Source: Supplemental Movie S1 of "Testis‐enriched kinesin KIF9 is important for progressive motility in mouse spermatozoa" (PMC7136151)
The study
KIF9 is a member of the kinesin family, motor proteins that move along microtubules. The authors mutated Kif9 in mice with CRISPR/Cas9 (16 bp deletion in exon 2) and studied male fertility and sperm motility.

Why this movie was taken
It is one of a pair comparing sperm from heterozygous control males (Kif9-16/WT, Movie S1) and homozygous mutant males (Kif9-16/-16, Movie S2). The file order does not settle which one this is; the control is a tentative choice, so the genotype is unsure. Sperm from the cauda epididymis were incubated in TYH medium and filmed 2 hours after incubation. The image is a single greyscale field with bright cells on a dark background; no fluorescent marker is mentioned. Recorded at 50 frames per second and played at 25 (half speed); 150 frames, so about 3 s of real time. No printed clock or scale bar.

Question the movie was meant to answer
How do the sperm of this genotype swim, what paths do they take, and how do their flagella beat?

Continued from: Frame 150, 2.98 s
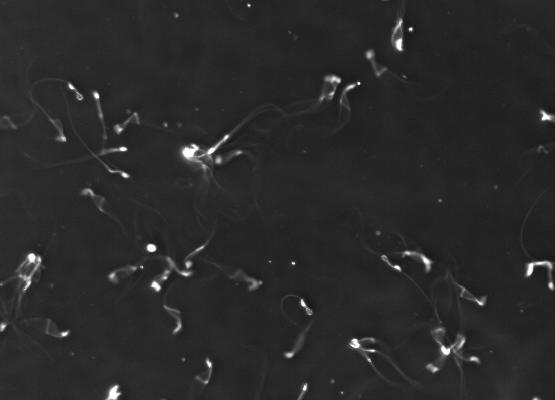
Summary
Each sperm swims by its flagellum: dyneins slide axonemal doublets, switching sides makes alternating bends, and bends travelling tailward push the head forward while it yaws. From 0.00 s most cells beat, and many progress along zigzag courses; the central cell swings about 20° either way but keeps one mean course (0.00-0.84 s). One sperm behaves differently: it folds into a crook and turns (0.64-0.92 s), hooks again (0.94-1.02 s), nearly stops, curls once more (1.36-1.46 s), then springs open and swims away. Beats that could be followed for several cycles ran at about 12-16 per second; one held near 12 while gaining ground every cycle (1.94-2.26 s). Another beat at about 15 per second with its head fixed from 0.40 to 1.88 s, then broke free and swam off. Head-associated clumps moved headward when their tails trailed together (1.72, 2.10 s), but stalled when thrusts opposed (0.92 s), and the upper clump reversed course near 2.3-2.5 s. Many contacts were brief crossings, although joined pairs kept together (1.96-2.98 and 2.56-2.84 s). A few looped or kinked sperm never shifted and are probably immotile and stuck to the glass.

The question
Largely answered. Most of these sperm beat vigorously two hours into incubation and travel on zigzag but fairly straight paths. In half-second windows, net travel was about 0.93 of the averaged path and the course turned at about 90° per second. In the paper's other movie, cells move about as fast (104 against 120 pixels per second) but circle in either direction at about 330° per second; 86% of windows turned faster than 180° per second, against 30% here. Circling at nearly normal speed means working flagella whose bends do not balance. This fits descriptions of Kif9-knockout mouse sperm as having abnormal waveforms from impaired switching of microtubule sliding, and of men lacking KIF9 as having poor progressive motility [PMC9846173]. The present movie is therefore very probably the heterozygous control, though this is an inference from behaviour. Waveforms here range from alternating S-shapes (0.32-0.38 s) to deep, held bends (0.68-0.74, 1.36-1.48 s) that resemble hyperactivation without proving it. Tracks are short, clumps tow neighbours, and distal tails are faint.

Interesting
First, sperm swim in head-associated groups (1.72, 2.10, 1.96-2.98 s), and pairs survive collisions that single contacts do not. In another mouse study, a head-joined trio progressed about twice as fast as single cells at similar path speed [PMC4354980]. I am confident about the association here, but not about any benefit. Diluting the sample, labelling individual sperm and comparing group with single-cell speeds would test it.

Second, a sperm beat with its head fixed for 1.5 s, then released itself after its deepest hook (1.86-1.94 s). Deep bending may help sperm let go of surfaces, which is its proposed use in leaving the oviduct wall; one release could also be chance. Filming many attached sperm with a Ca²⁺ indicator, with CatSper blocked or absent, and asking whether deep bends precede release would test it.

Third, the circling in the other movie could come from a one-sided beat or from a failure to roll, since non-rolling mouse sperm with asymmetric beats also circle [PMC4354980]. The difference in paths is clear, the cause is not. Faster imaging that scores head orientation and bend angle on each side, in both genotypes, would separate them; restoring KIF9 should straighten the paths.

